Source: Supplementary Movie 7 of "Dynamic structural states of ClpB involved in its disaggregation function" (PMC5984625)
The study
The authors use high-speed atomic force microscopy (HS-AFM) to film single oligomers of purified Thermus thermophilus ClpB, an AAA+ ATPase that works as a ring-shaped hexamer, and study how nucleotides and mutations affect the oligomers.

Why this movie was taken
It is one of two movies at 2 mM ATP made to look at the behaviour of neighbouring oligomers. The protein is ΔN-TClpB, lacking the N-terminal domain and treated as wild type in this paper. Samples were preincubated with 2 mM ATP at 55 °C for 1 min, placed on bare mica and imaged in buffer at 25 °C in tapping mode. There is no fluorescent marker: the image is surface topography, with black low and brighter yellow-white higher. The AAA2 side preferentially faces the mica. Single panel, after a title card; 0.1 s per frame, labelled real time, with a clock in seconds at upper left. No scale bar is seen in the frames supplied.

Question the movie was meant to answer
How do neighbouring ClpB oligomers behave over a few seconds in ATP, in shape, in make-up and in relation to each other?

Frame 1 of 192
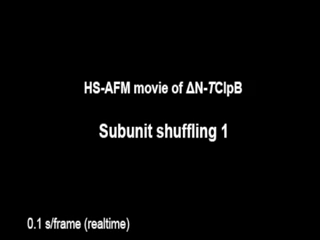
ClpB rescues proteins from aggregates. Each subunit carries two ATPase modules, AAA1 and AAA2, plus a coiled-coil middle domain through which, in cells, the DnaK chaperone system regulates it. Other work shows that six subunits form a two-tiered ring, and ATP binding and hydrolysis drive pore loops that thread a substrate polypeptide through the central channel. ATP sits at the interfaces between subunits, so the nucleotide cycle that powers threading also affects how firmly the ring holds together. ClpB hexamers are known to exchange subunits in solution, which might let a ring fall apart and re-form if it jams on a substrate.

Here the N-terminal domain is missing, and no substrate or DnaK is mentioned, so any motion should reflect the ATPase core itself. With AAA2 preferentially toward the mica, the tip should mostly trace the AAA1 face. At 25 °C this thermophile's enzyme probably cycles well below its physiological rate, and adsorption to mica may restrain or distort the rings.

No oligomer is visible yet: this is the title card, so the starting state cannot be judged. Its title, "Subunit shuffling 1", is the authors' interpretation. The test is whether neighbouring oligomers visibly change shape, open, or lose and gain subunits within seconds.

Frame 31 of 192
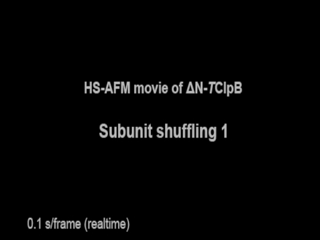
The ClpB oligomers are still out of view, because the title card is only now fading, so this interval shows nothing about their shape, make-up or contacts. None of the elapsed playback counts as time in the ATPase reaction; the clock on the recording itself will have to set that.

The stated 0.1 s per frame does limit what can be learned. ATP turnover by ClpB is generally slow, on the order of seconds or longer per subunit without substrate, and probably slower still for this thermophile at 25 °C. Rearrangements of whole subunits or rings lasting several tenths of a second should therefore be resolvable, whereas individual pore-loop movements, which other work places in the microsecond-to-millisecond range, would be blurred within a single scan. A subunit that appears or vanishes between two scans could have moved without its path being caught.

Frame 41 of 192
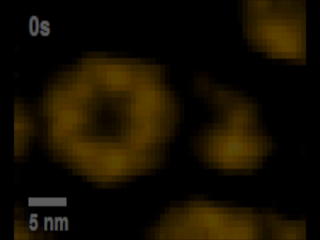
The ClpB oligomers are now in view at 0 s, in differing states of assembly. One forms a closed ring about 17 nm across around a low central pore. Allowing for tip broadening, that fits a hexamer, known from other work to be roughly 15 nm wide, although its subunits are not resolved well enough to count. The rim is uneven, with several higher patches, as expected if subunits sit at different heights around an asymmetric or spiral ring; uneven adsorption to the mica could look the same.

Beside it, across a gap of a couple of nanometres, lies a smaller particle, a tall lobe with a lower curved arm and no closed pore. Its traced bulk is only about a quarter of the ring's, so it is probably a fragment of one or two subunits, either shed from a ring or never assembled, and so a possible donor or partner for the ring. No exchange has been seen yet. The picture is still fading in, so brightening over the next frames will not mean the protein is growing taller.

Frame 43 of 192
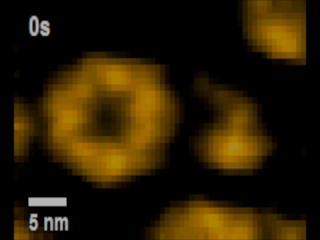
The ClpB oligomers have not changed: the clock still reads 0 s, and every outline and height peak stays in place while the same scan fades in. This interval therefore says nothing about how stable the ring is in ATP.

The clearer view does sharpen the starting state. The closed ring carries about four distinct high points with lower protein between them, so the AAA1 face is uneven. Those peaks probably mark subunits, or pairs of them, standing higher than the rest, but they cannot be read as a subunit count, because low-lying subunits could merge into the rim.

The ring is also crowded. Besides the partial assembly, another particle lies within a nanometre or two on its opposite side, and more oligomers sit nearby, only partly in view. Subunits could thus pass between neighbours over short distances, but closeness alone does not show exchange.

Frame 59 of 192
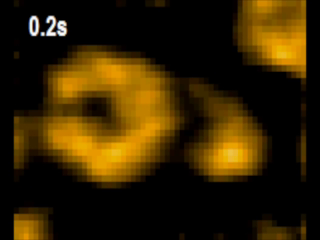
The closed ring has opened on one side within a single scan. At 0.1 s its rim was still continuous, with only the heights of its peaks rearranged and no dip where the break would come. By 0.2 s a low cleft connects the pore to the outside, right where one of the tallest peaks stood and facing the closest neighbour. The rest of the rim persists, so a subunit interface has probably parted, with flanking subunits shifting apart or one dropping lower. Loss of a subunit would look similar, and the cleft is not fully down to the mica. ATP hydrolysis loosening that interface is plausible, but one scan cannot separate it from thermal motion or tip force.

Low material now nearly bridges the ring to the neighbours on both sides, though no subunit has visibly crossed. The partial assembly keeps its tall lobe. Another oligomer, seen only at its edge below, slips out of view, but the partial assembly's lobe and the neighbour above shift the same way in this scan while the ring stretches. A shift of the scanned field therefore probably explains much of that loss, and it is not evidence that the oligomer detached.

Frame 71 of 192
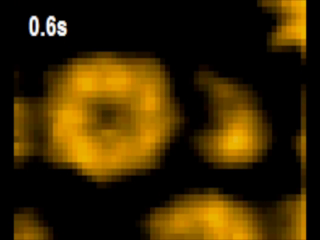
The ring has resealed: the cleft of 0.2 s is gone by 0.3 s, and the rim stays continuous through 0.6 s. The opening therefore lasted only about one scan and was reversible. The simplest reading is that a subunit interface parted, or a subunit dipped, and then docked back. Swift replacement by a neighbour's subunit cannot be excluded, since identical subunits carry no identity.

The resealed site becomes the tallest part of the rim at 0.4 s, then sinks until the heights are more even at 0.6 s, as if that subunit were rising and settling relative to the rest. Nucleotide changes at its interfaces could drive this, though no ATPase step is visible.

The partial assembly keeps its lobe and arm, with no visible transfer to the ring. The oligomer below reappears at 0.3 s as the other neighbours also shift back, which fits a shared shift of the field. Because the ring was stretched in that 0.2 s scan, scan distortion may also have exaggerated the cleft.

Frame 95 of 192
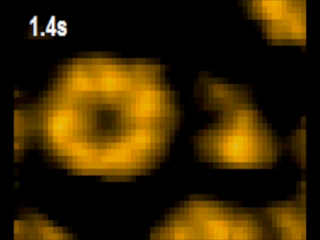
The ClpB ring now holds together, staying closed around its pore at every recorded time from 0.6 to 1.4 s, so the earlier opening was a brief excursion and not the start of disassembly. The subunits still shift in height within it. Opposite sides of the rim stand tallest at 0.7 s and again at 0.9 and 1.0 s, the heights even out at 1.1 s, and the side facing away from the partial assembly is tallest again by 1.4 s. Subunits changing nucleotide state out of step could cause this, as could thermal rocking on mica. The 1.0 s rise says less, because the partial assembly rose too.

A corner shows on the ring's lower edge at 0.7 and 0.8 s, and at 1.1 s the ring stretches and a low bulge projects there, shrinking by 1.4 s. A subunit may have swung outward and redocked, but the lower neighbours also recede and return around then, so scan distortion may contribute.

Low material bridges the partial assembly to the ring at 0.9 and 1.0 s, then parts, leaving its lobe and arm as they were: contact without visible exchange.

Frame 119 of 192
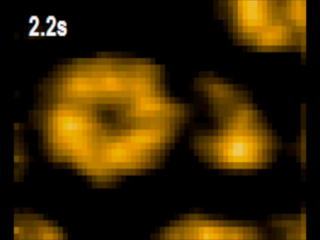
The ClpB ring holds together but does not hold one shape, as if its subunits tilt and slide against each other without letting go. A corner projects 1.5–2 nm from its lower edge at 1.5–1.7 s, shrinks to about 1 nm or less at 1.8–1.9 s, and is back at 2.0 s. A subunit there may be swinging out and in, but because the corner comes and goes within single scans, scan distortion remains possible.

The rim also dips at changing places without opening, most deeply at 1.5 and 1.8 s on the lower side facing away from the partial assembly. By 2.2 s the part facing the partial assembly has sunk slightly between two higher peaks, drawing the pore into a slot toward that side, while the opposite side stands tall. This dip is no deeper than those that recovered, so it need not mean a failing interface. Unequal nucleotide states among subunits could produce such asymmetry, as could thermal motion on mica.

The partial assembly keeps its lobe and arm. Low material links it to its far neighbour at 1.6 s but is gone by 1.8 s, with no visible transfer.

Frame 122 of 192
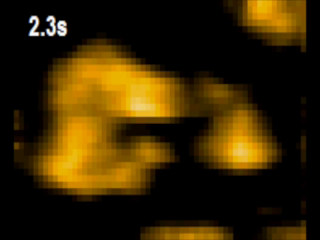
The ClpB ring has broken open on the side facing the partial assembly, becoming a C in one scan, from 2.2 to 2.3 s. The cleft runs where the rim had sunk slightly, but equally deep dips elsewhere had recovered, so that sinking was at best a weak warning. This opening is larger than the one at 0.2 s: the pore now joins the outside through a channel nearly down to the mica, and the ring lengthens by a few nanometres. The partial assembly barely changes size, so stretching of the whole scan is a poor explanation.

One free end rears up as a tall lobe, while the other stays low and small, as if subunits had tilted apart or one had been displaced. The lobe's abrupt, straight edge along the cleft suggests it moved or dropped mid-scan, so its shape may be a composite. Low material now bridges this end to the partial assembly's arm: contact that could permit exchange, but no subunit visibly crosses. Weakened ATP-site contacts are a plausible cause; tip force remains possible.

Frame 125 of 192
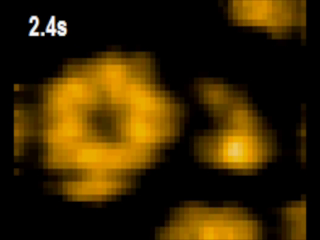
The ClpB ring has closed again within a single scan, so even the wide C-shaped opening at 2.3 s was reversible. By 2.4 s the rim is continuous around a well-defined pore, and the tall free end has settled to the height of its neighbours. About six modest peaks now ring the pore, as a hexamer would give, though they are too faint for a firm count. A parted interface probably re-docked, perhaps with ATP again bridging it.

The closure may not have kept every piece. A low lobe now hangs from the lower rim by a narrow neck, where the open ring's lower edge lay and near the earlier bulge. It could be a subunit squeezed out or left behind, or one arriving; a ring jumping mid-scan, so that its edge was traced twice, would look similar.

The bridge to the partial assembly is gone, and that assembly keeps its lobe and arm, so their contact left no visible transfer.

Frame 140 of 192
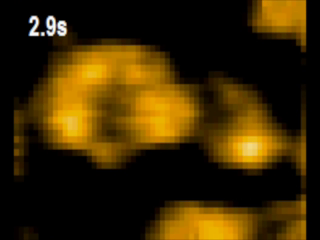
The ClpB ring swings from a strained shape to a nearly symmetrical one and back within half a second, and its rim now weakens more often than before. At 2.5 s it stretches between its neighbours, and the rim sinks on both sides of the segment facing the partial assembly, most deeply in the upper rim toward the neighbour behind. From 2.5 to 2.7 s the facing subunits stand high, and at 2.6 s the pore nearly fills in. Three scans make this a sustained tilt or lift of that segment. By 2.8 s the ring is round, with a clear pore and more even heights. By 2.9 s its lower rim has sunk into a low, thin stretch between taller flanks, suggesting a loosening interface there. The rims at 2.5 and 2.9 s are lower than in any closed scan from 0.3 to 2.2 s, so recovery at 2.8 s does not show that the ring is stable.

The lobe hanging at 2.4 s is no longer separate at 2.5 s and has no counterpart in the round ring at 2.8 s, so it was probably a redocking subunit or a double trace. Uncoordinated nucleotide states could drive these swings, as could thermal motion or tip force. The partial assembly keeps its lobe and arm despite repeated low bridges, so exchange remains unseen.

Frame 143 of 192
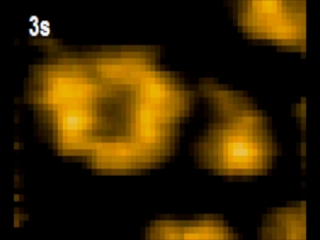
The ClpB ring recovers before the weak site seen at 2.9 s becomes an opening. By 3.0 s its sunken lower rim has risen and thickened into a continuous wall around a wide, clear pore, so that segment had probably tilted or dropped rather than left. About six high points can be picked out, but most are faint and such counts have wavered from scan to scan, so they cannot show that the make-up is unchanged. The ring's overall size has not changed, which fits no net loss; replacement by an identical subunit between scans would be invisible.

The strain seems to shift rather than vanish. The lowest part is now the upper rim. The tall, broad segment facing the partial assembly narrows to a ridge along the pore, while the opposite upper flank swells outward by 1–2 nm. Coupled subunit movements could do this, whether driven by nucleotide changes or by thermal motion.

The low bridge beside the partial assembly's lobe has parted, leaving only the arm's tip near the ring, with no visible transfer. All the oligomers shift slightly in the same direction, so drift probably explains much of the neighbours' apparent travel here.

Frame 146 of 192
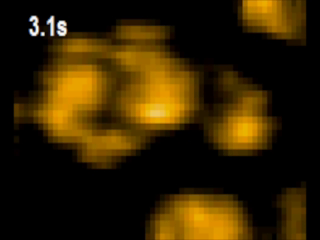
The ClpB ring has lost its 3.0 s symmetry within one scan, with its subunits apparently regrouping rather than leaving. The segment facing the partial assembly broadens inward over the pore, and its lower end becomes the tallest point. The pore shrinks to a low furrow between this segment and the opposite flank. Both ends of the segment are now weakly joined: the lower rim, only just recovered, sinks and meets it through material about as low as the 0.2 s cleft, and the upper rim is nearly as low. The ring is not open to the mica, but two interfaces on either side of one segment are probably strained. Low lobes also spread beyond the upper rim.

All the oligomers shift 1–3 nm the same way, so drift explains why more of the lower neighbour is visible. The ring's lower rim lags behind, stretching the ring by about 2 nm. The tall segment's abrupt lower edge suggests a jump mid-scan, so this may be a composite shape. Nucleotide-driven tilting is plausible, as are thermal motion and tip force.

Faint low material links the tall segment to the partial assembly, which keeps its lobe and arm, so exchange remains unseen.

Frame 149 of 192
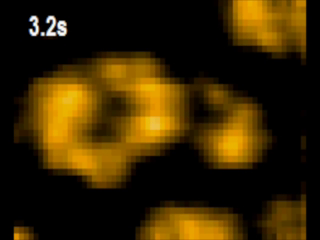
The ClpB ring relaxes in part within one scan, reopening its pore as the segment facing the partial assembly withdraws about 1 nm outward. The pore is now an oblique slot with two low spots, narrowed between them. The sunken lower rim has risen and rejoined that segment, though it is still lower than in the earlier closed ring. The loose lobes above have gathered into an upper rim, but its junction with the opposite flank stays nearly as low as the 0.2 s cleft and is now the ring's weakest point. Measured against the neighbours' shared drift, the ring also shortens by 1–2 nm.

The strain is therefore not released. The tall point stays near the lower end of the facing segment, which makes a purely mid-scan artefact less likely there than I suggested at 3.1 s, and the opposite flank rises into a ridge. Opposed subunits may be raised together, by nucleotide state or by thermal tilting.

The partial assembly now shows a C-like outline, its hollow facing the ring and low bridges at both ends. That geometry would favour exchange, but its lobe and arm persist and no subunit visibly crosses.

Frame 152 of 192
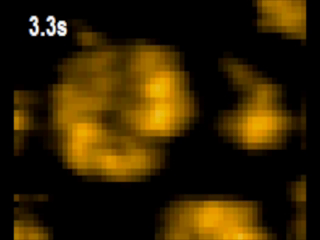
The ClpB ring is now weak at both ends of one segment. The flank away from the partial assembly, a tall ridge at 3.2 s, sinks along its upper part within a single scan, leaving height only near the lower rim, while the segment facing the partial assembly stays raised as two peaks. The junction between that segment and the sunken upper rim is the lowest part of the ring, low for the third scan running. A notch also cuts in between the segment and the lower rim, where strain showed at 3.1 s, but does not reach the pore. So a block of probably two subunits stands between two loosened interfaces. Other work has described half-spiral ClpB rings with a second seam opposite the first [PMC8376356], though these two sites are closer together than that. Unequal nucleotide states, thermal tilting or tip force could each loosen them.

The pore shrinks to one low spot, as if the sinking subunits lean inward. A low lobe appears just beyond the sunken flank. It could be a displaced subunit, a passing fragment or a mid-scan jump.

The oligomers drift together by 2–3 nm, but the ring's facing side lags and its gap to the partial assembly widens by about 2 nm. Both bridges vanish and the partial assembly's arm straightens outward with its lobe intact, so this close approach again ended without visible exchange.

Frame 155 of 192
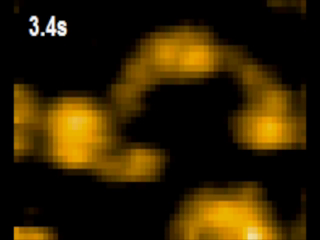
The ClpB ring has burst open within one scan and joined its neighbour, the first sign that the oligomers' make-up may be changing. The interface notched at 3.3 s, between the raised segment and the lower rim, has parted completely, leaving bare mica where the pore and facing side stood. At its other end, where the upper rim had been low since 3.1 s, the segment is still held by a thin strand of the sunken flank. Hinging there, it appears to have swung several nanometres outward along the upper rim. It still shows two peaks, and with its strand it makes up roughly a third of the ring's traced bulk, so it is probably about two subunits. The ring's remainder is a tall lobe touching the neighbour behind it, with a short tail.

Low protein also links the segment to the partial assembly's arm. It could thus be handed over or pulled back; transfer is not complete. Weakened ATP-site contacts are plausible, as is tip force, and tip broadening could exaggerate the links.

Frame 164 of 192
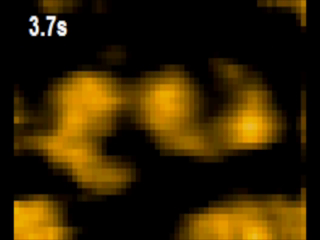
The ClpB ring has split: the segment that swung out at 3.4 s comes loose from both partners, then returns between them. At 3.5 s its strand to the ring's remainder has shrunk to faint low material, and a thin link still reaches the partial assembly's arm. By 3.6 s that link is gone and at most a trace joins it to the remainder, so the handover I considered at 3.4 s did not go through by that route. The segment's outline halves at 3.6 s, with a stray scrap beside it, and is restored at 3.7 s, so it was probably moving during that scan and only partly traced. Meanwhile the remainder spreads from a lobe and tail into a stable C, probably as its subunits rearrange, though gain from the neighbour behind it is possible. The C keeps a little over half the original ring's bulk, as three or four subunits would.

At 3.7 s the segment has moved several nanometres relative to the partial assembly, beyond the shared drift. It touches the C's upper end, while its new tail reaches the foot of the partial assembly's lobe. It could rejoin either, so exchange is still undecided. Exposed ATP-site interfaces may favour recapture, and mica probably keeps the loose piece nearby; tip force could contribute to its movement.

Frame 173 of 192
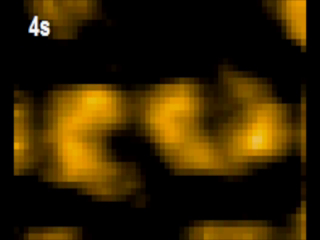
The ClpB segment that broke from the original ring has now joined the partial assembly, the clearest case yet of subunits changing partners. At 3.8 s the segment still has low bridges to both sides. At 3.9 s its link to the C-shaped remainder is gone, and segment and partial assembly shift together by about 3–4 nm relative to the C. They swing back together at 4.0 s, as two bodies gripping each other would, though dragging of both by the tip is possible. Their shared lower rim then thickens, making a U-shaped, incompletely closed ring around a new hollow.

Exposed ATP-site interfaces on both pieces probably docked, with ATP stabilising the join, though neither is visible here. The donor stays an open C, as expected after losing perhaps two subunits. The exchange may not be final: low material touches the C's upper end again at 4.0 s, and the new assembly remains open along its upper side.

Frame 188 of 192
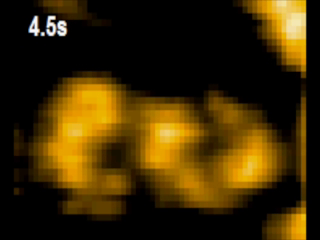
The transferred ClpB segment keeps its new partner but is also re-engaging its old one, so it now sits between two incomplete rings. From 4.0 to 4.5 s its lower rim stays joined to the former partial assembly in every scan, even though that join thins at 4.1 and 4.3 s and regains height each time. The distance between the tall points of these two pieces has stayed near 12–13 nm since 3.7 s, while the distance from segment to donor varies by several nanometres. They therefore move as one body, which makes a lasting association more likely than a passing touch, but the upper side never clearly seals.

Meanwhile, the low bridge to the donor C persists and thickens; at 4.3 s it is about as strong as the join to the new partner. By 4.5 s donor and segment nearly enclose a second hollow, so my description of the donor as simply staying open no longer fits. Exposed subunit interfaces on both flanks probably compete for the same segment, though tip broadening could thicken the new bridge.

The donor's lower arm curls toward the segment, flexing rather than staying rigid; its banded end at 4.5 s may be a mid-scan jump. Which ring will keep the segment is still unsettled.

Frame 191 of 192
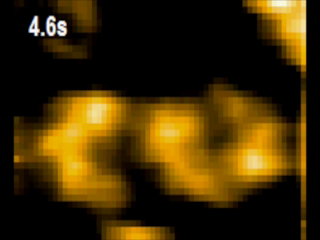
The transferred ClpB segment now holds its new partner more firmly than its old one. At 4.6 s a continuous ridge runs from the segment's tall point into the shared lower rim, while the bridge to the donor is lower than at 4.5 s, and low material partly fills the gap along the upper side. The pair thus approaches a small closed ring, probably through docked subunit interfaces, though the upper seam stays too low to call sealed. All the pieces have been traced taller since about 4.2 s, so the ridge's extra height need not mean a tighter join or added subunits.

The donor loses ground: the hollow it nearly enclosed with the segment at 4.5 s has opened downward, leaving only the low upper bridge. Its lower arm is smooth again, supporting a mid-scan jump behind the earlier banding. Its back now bulges toward the neighbour behind, a possible new partner, with no subunit seen to cross.

Over 4.6 s in ATP, then, one ring opened and closed reversibly, then split, and its piece associated with a neighbour. That supports shuffling, but does not show that ATP drives it or that the transfer is final.

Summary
ClpB is an ATP-powered ring that threads proteins out of aggregates. Its ATP sites lie between subunits, so the nucleotide state affects both threading and ring cohesion. From 0 s, one closed ring, probably a hexamer, lay beside a fragment with about a quarter of its bulk. The ring opened at 0.2 s and resealed by 0.3 s. Until 2.2 s it stayed closed while subunit heights shifted unevenly around the rim. It opened wide as a C at 2.3 s and closed by 2.4 s. Its rim then weakened more often, with recoveries at 2.8 and 3.0 s, and from 3.1 to 3.3 s it was low at both ends of the segment facing the fragment. At 3.4 s the ring burst: the segment parted at one end and swung out on a thin strand at the other. The segment, about a third of the ring's bulk and so probably two subunits, was essentially free at 3.6 s, leaving a C with a little over half the bulk. From 3.7 s it kept a constant 12–13 nm spacing from the fragment, moved with it at 3.9 s, and formed a U-shaped assembly at 4.0 s. By 4.6 s the pair resembled a small, incompletely sealed ring, still weakly bridged to the C-shaped donor. Nucleotide changes, thermal motion and tip force could each contribute.

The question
In ATP, neighbouring oligomers changed shape within 0.1 s, opened and closed reversibly, and finally appeared to change make-up. The movie answers this partly. Shape change and reversible opening are clear: 0.2–0.3 s (by frame 71) and 2.2–2.4 s (frames 119–125). Splitting is also clear at 3.4–3.6 s (frames 155–164). Association of the loose segment with the partial assembly is well supported at 3.7–4.6 s (frames 164–191), because the two keep their spacing while the donor's distance varies; but the new assembly never clearly seals and the donor bridge remains. The movie thus supports subunit shuffling in one event. It cannot show that ATP drives it, count subunits firmly, exclude tip effects or reveal swaps of identical subunits between scans. The neighbours shift largely together from scan to scan, so their apparent travel is mostly not independent movement.

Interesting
1. The piece that moved kept two peaks at 3.3–3.4 s and carried about a third of the ring's bulk, so exchange may proceed by small multi-subunit blocks. Confidence is moderate for this event, because tip broadening inflates small pieces and peaks are not a firm subunit count. Two-colour single-molecule mixing with photobleaching steps could test whether subunits transfer together, and native mass spectrometry could look for dimers.

2. The ring and partial assembly were bridged by low material repeatedly, already at 0.9–1.0 s, yet visible transfer followed only after the ring broke. Ring opening, rather than encounter, may limit exchange. Confidence is moderate for this pair. Crosslinking subunit interfaces should block exchange without preventing contact, and many pairs should be scored.

3. The reversible openings and the split may differ in how many interfaces fail. Those at 0.2 and 2.3 s each had one cleft and little warning: there was no dip before the first, and before the second only one no deeper than dips that recovered. The split came after three scans with two weak sites flanking one segment. A ring weak at one interface may reseal, while one weak at two may release the block between. Confidence is low, given so few events. Scoring the number of weak sites before many openings, at several tip forces and in ATP, ATPγS and hydrolysis-deficient mutants, would test this.

